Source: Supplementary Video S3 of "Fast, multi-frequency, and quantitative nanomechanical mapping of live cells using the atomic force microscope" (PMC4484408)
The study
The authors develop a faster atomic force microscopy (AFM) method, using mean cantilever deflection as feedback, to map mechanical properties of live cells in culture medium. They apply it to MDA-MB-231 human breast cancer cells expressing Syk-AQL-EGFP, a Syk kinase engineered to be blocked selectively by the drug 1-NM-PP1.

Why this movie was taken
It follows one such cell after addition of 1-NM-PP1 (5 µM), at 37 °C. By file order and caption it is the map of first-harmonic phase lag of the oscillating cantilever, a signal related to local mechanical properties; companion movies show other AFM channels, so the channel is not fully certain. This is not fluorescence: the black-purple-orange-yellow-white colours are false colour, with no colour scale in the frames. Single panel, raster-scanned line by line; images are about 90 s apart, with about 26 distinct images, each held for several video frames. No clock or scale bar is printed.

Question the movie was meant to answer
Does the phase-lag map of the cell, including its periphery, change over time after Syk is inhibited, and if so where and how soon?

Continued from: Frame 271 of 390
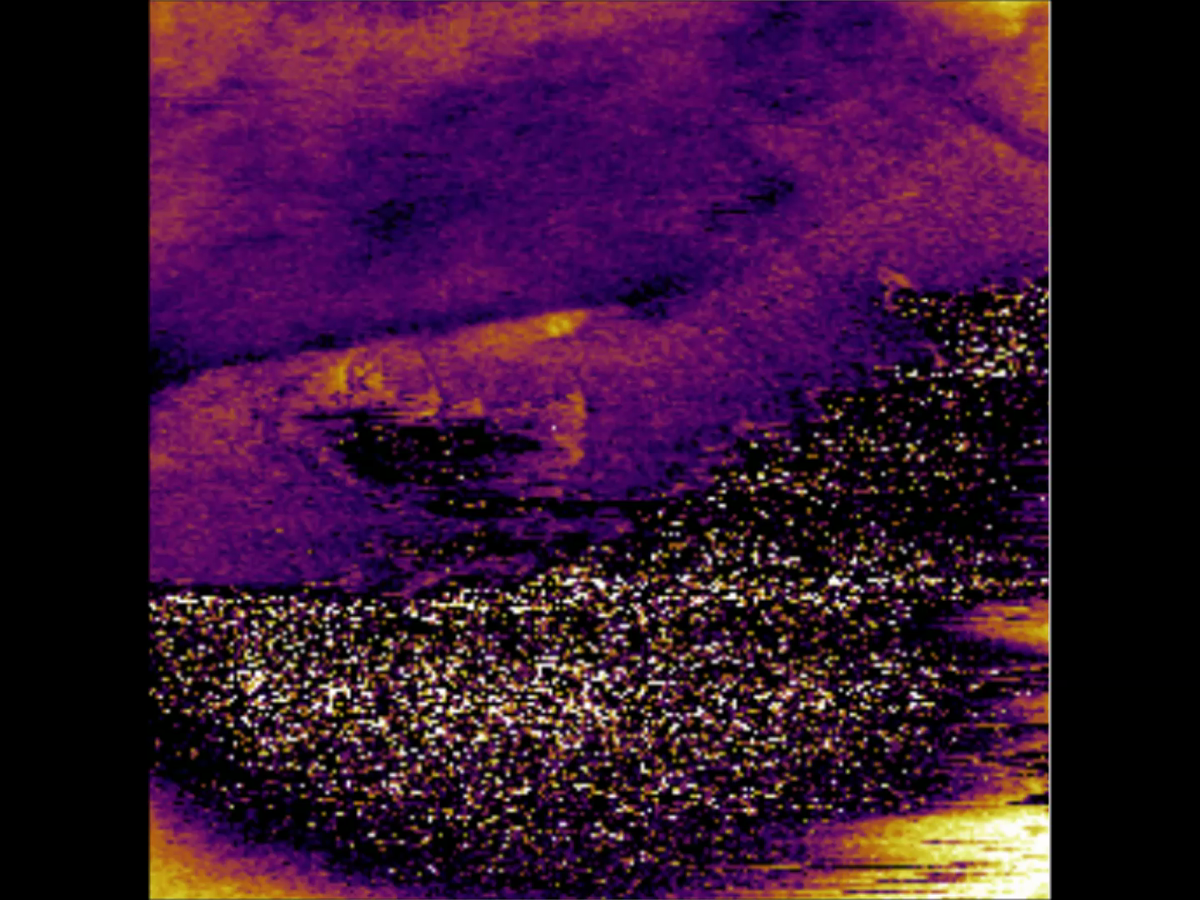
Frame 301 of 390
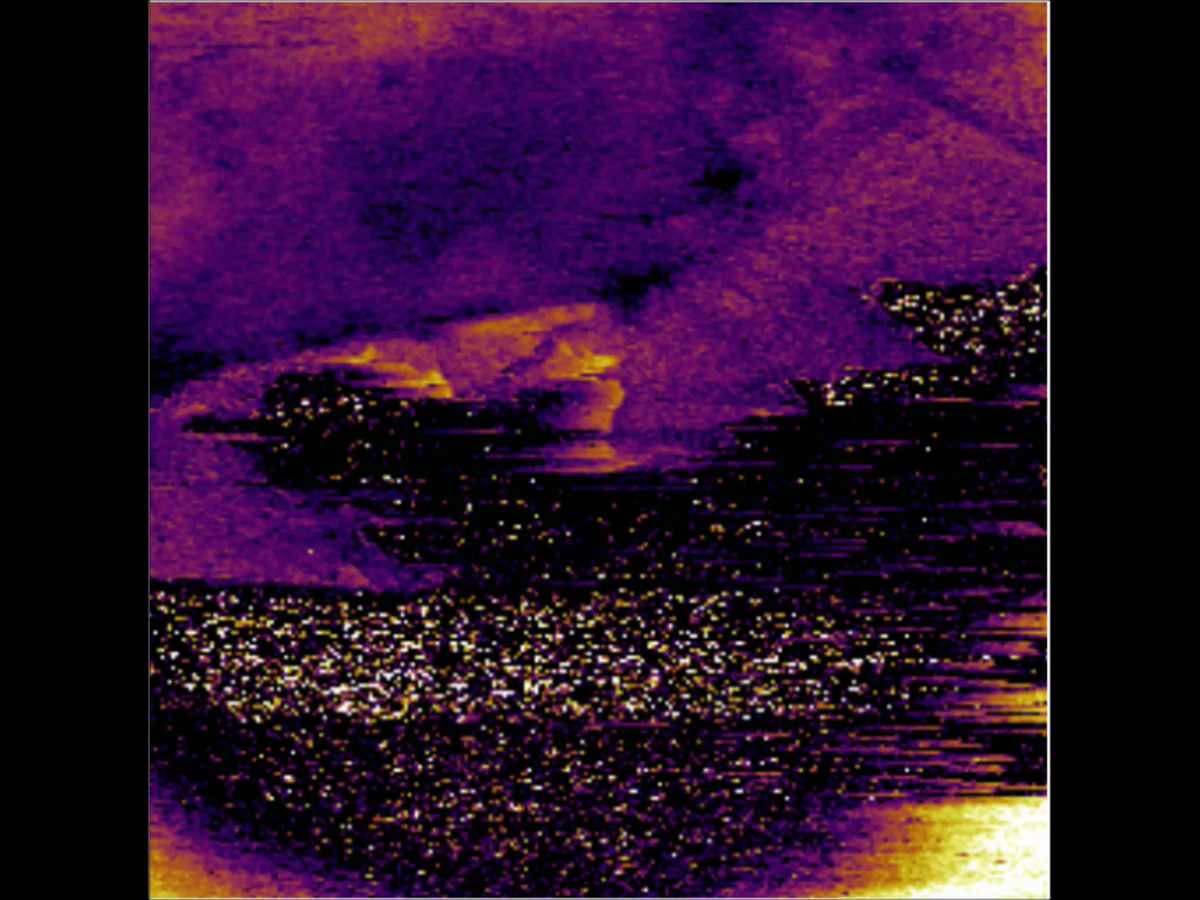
The cell's lamella has failed behind the flatter margin: from one map to the next (about 1.5 min if the stated spacing holds) the gap-like patch grew inward and sideways, then joined the dish outside as the rim near the corner vanished. This confirms a true opening over a merely thinned sheet. Away from the corner, a remnant of lamella still holds its old outer edge, so adhesions there probably persist while the sheet behind them tears and recoils under actomyosin tension.

The gap's inner border now carries sharp, high-phase flaps, probably membrane and cortex that have folded or bunched as they pulled back. The neighbouring oblique margin lost some of its tip but otherwise retreated only modestly. The body beyond the low-phase line stays intact with modest phase changes, so this is local failure rather than whole-cell collapse. Scan-line streaks run through the torn region and the dish signal beside it, so the tip may be catching loose material or enlarging the tear; Syk inhibition cannot be separated from that damage here.

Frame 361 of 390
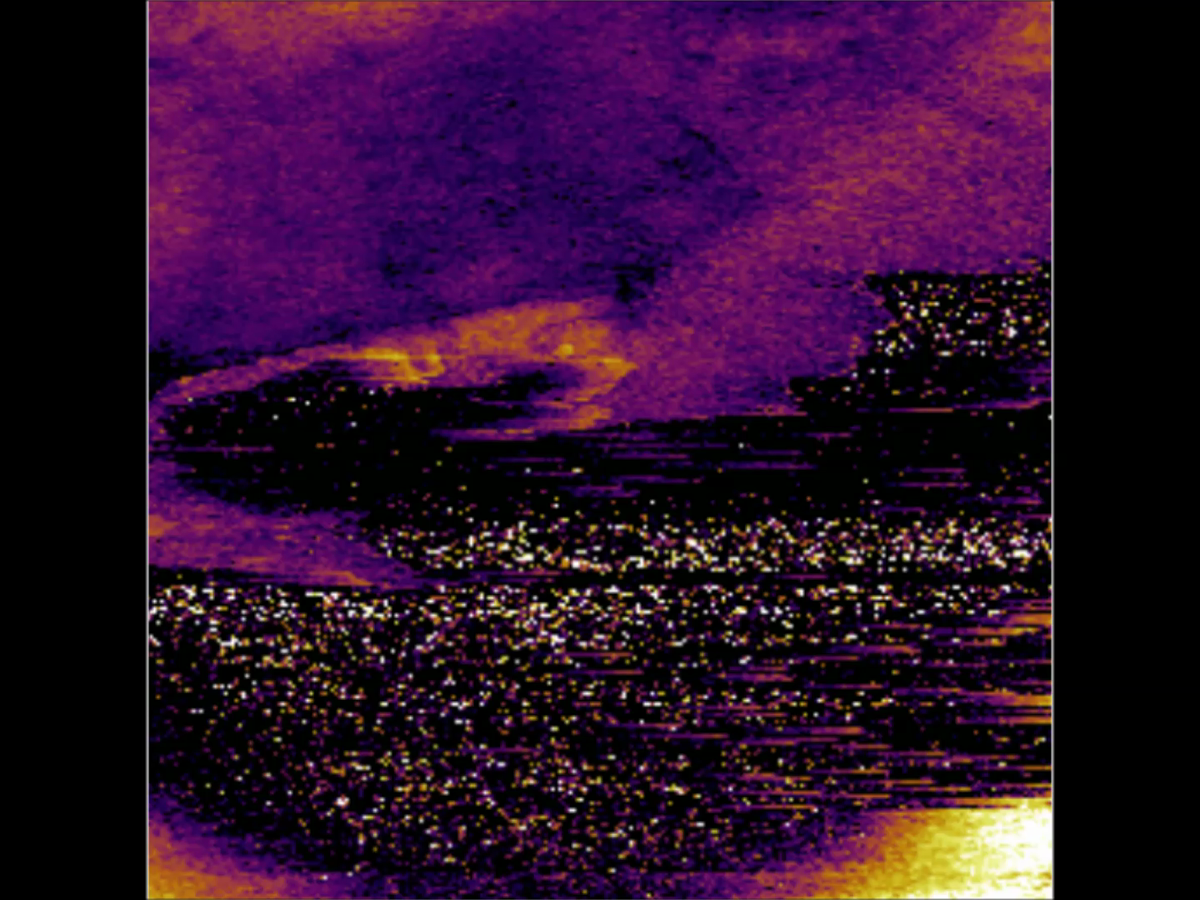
The cell is settling after the tear: over two maps (about 3 min if the stated spacing holds) its ragged gap has become a smoother, inward-curved border as the remaining lamella recoils. The gap first spread sideways, nearly cutting off the outer remnant, which now joins the body only by a thin strip in view. The flap beside the oblique margin then pulled in, taking that margin's tip with it, and the thin margin below the farthest notch withdrew too.

The remnant has shrunk but keeps its outer edge, so adhesions there probably still hold. In other adherent cells, contractile edges bow inward between adhesions like this. A high-phase strip lines the new border, consistent with gathered cortex and membrane.

The body remains intact, so the membrane around the opening has probably sealed, though phase cannot show this directly. The low-phase spots near the tear have faded or shrunk, perhaps because local tension eased. The remnant's fixed outer edge shows that drift alone does not explain the recoil. Streaks near the flap mean the tip may still be pulling on it, so a Syk effect remains unproven.

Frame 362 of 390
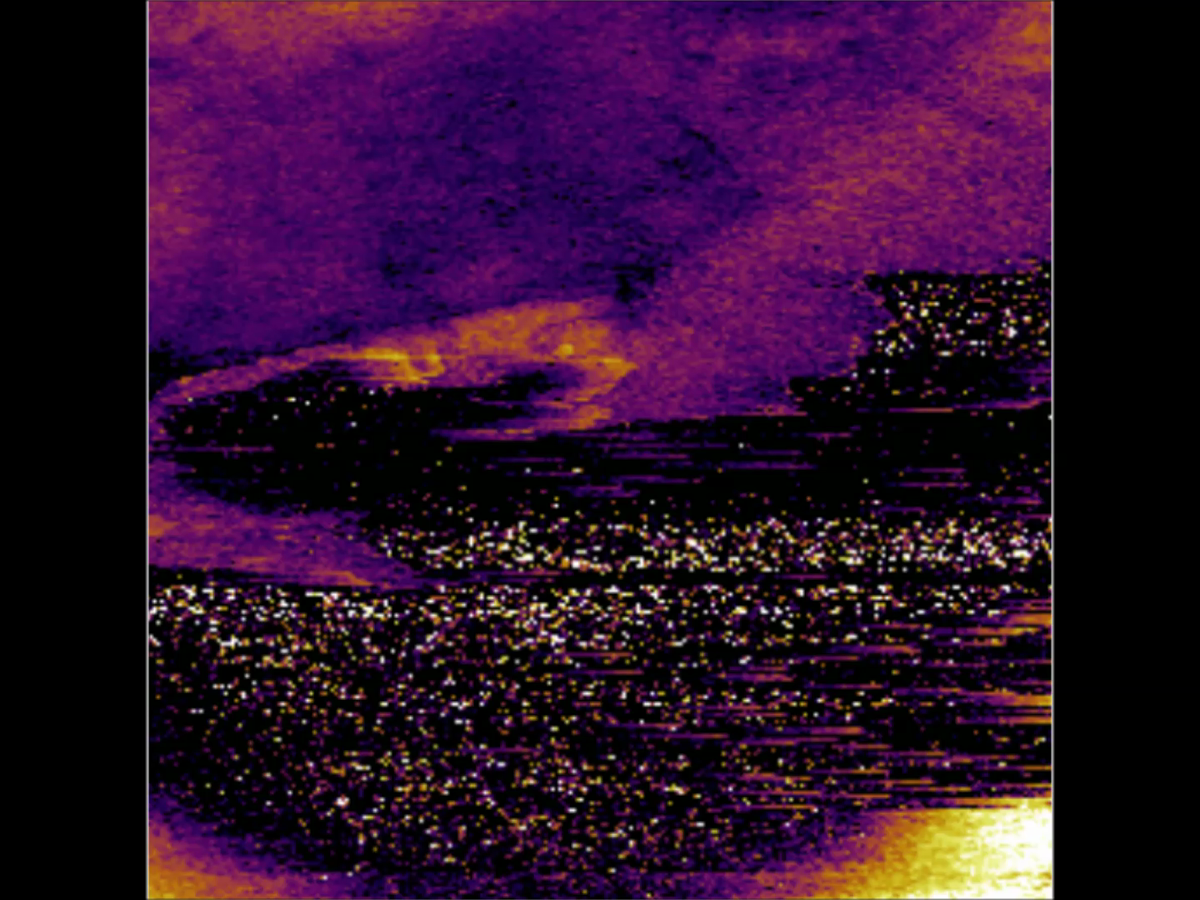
The cell shows no change here, because this frame repeats the same AFM map: the gathered border of the tear, the thin strip tethering the outer remnant and even the speckle over the dish are all identical. The repeat therefore cannot tell us whether the lamella has stopped recoiling or whether the remnant's adhesions are holding. Only a new scan could show whether actomyosin tension is still drawing the torn border inward, and a Syk effect is no better supported than before.

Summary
This MDA-MB-231 cell spreads by balancing actomyosin pull against integrin adhesions, and its cortex and viscous cytoplasm shape how the tip's response lags. The movie holds 13 distinct maps, one before inhibitor and 12 after. At the stated 90 s per map, the 12 span about 16 to 17 min, but no clock is shown and the gaps may be unequal. In the first map after inhibitor the oblique margin had retracted, the bands inside the edge had faded and phase had fallen across the body. Phase fell further, unevenly, over the next two maps while retraction slowed. From frame 91 to frame 241, low-phase structures behind the nearly fixed flatter margin moved steadily inward, roughly doubling their distance from the edge; they are probably actin arcs in retrograde flow. At frame 241 those along the oblique margin broke up and phase dropped again in the central body. One map later (frame 271) the lamella behind the flatter margin separated from the body, and by frame 301 the gap had opened onto the dish. By frame 361 its ragged border had become smoother and inward-curved, while an outer remnant stayed attached. The body remained in place, so failure was local, although I cannot confirm that its membrane stayed sealed.

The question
The movie answers partly. The phase map clearly changes, and so does the periphery. The largest body-wide fall and oblique retraction are already present in the first post-inhibitor map (frame 31), at an unstated time after the drug. Phase falls again by frames 61 and 91, and more at frame 241. Rim structures reorganise through frames 91–241, and the lamella fails at frames 271–301, roughly 12 to 14 min after the first post-inhibitor map if the stated spacing holds. The movie does not show that Syk inhibition is the cause: it has one cell, a single baseline map and no vehicle control. The speckle over the dish is no control either, because the tip hardly oscillates there. A smooth off-cell corner also lost phase, though less than the body at first, so cantilever conditions may contribute. The tip may have caused or enlarged the tear. Phase alone cannot be read as stiffness or viscosity; in other multi-harmonic AFM, phase lag also grows as the lever nears the surface (PMC8752865). Companion modulus maps of this cell show a higher storage modulus at the rim from frame 91, but a thin sheet over a stiff dish could raise it too.

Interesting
Low-phase structures moved inward behind a nearly fixed edge before the lamella failed, and they coincide with raised cantilever deflection in the companion map. They may be contractile arcs loading the sheet, though they could be ridges. I am fairly sure of the motion, less of its nature. LifeAct imaging during AFM, with and without blebbistatin, would test this.

The sheet tore behind its outer edge and left a remnant attached (frames 301–362). Adhesions there may have outlasted the lamella. I am fairly sure about the geometry, but not whether contraction or the tip started the tear. Paxillin imaging, lower tip force and unscanned 1-NM-PP1-treated cells would help, as would treated cells with wild-type Syk.

High phase appeared beside the separation at frame 271 and later lined the opening. This could be folded membrane or actin gathered during repair, but steep topography could mimic it. I have low confidence in repair. Calcium, membrane and actin reporters with simultaneous height maps would separate these.

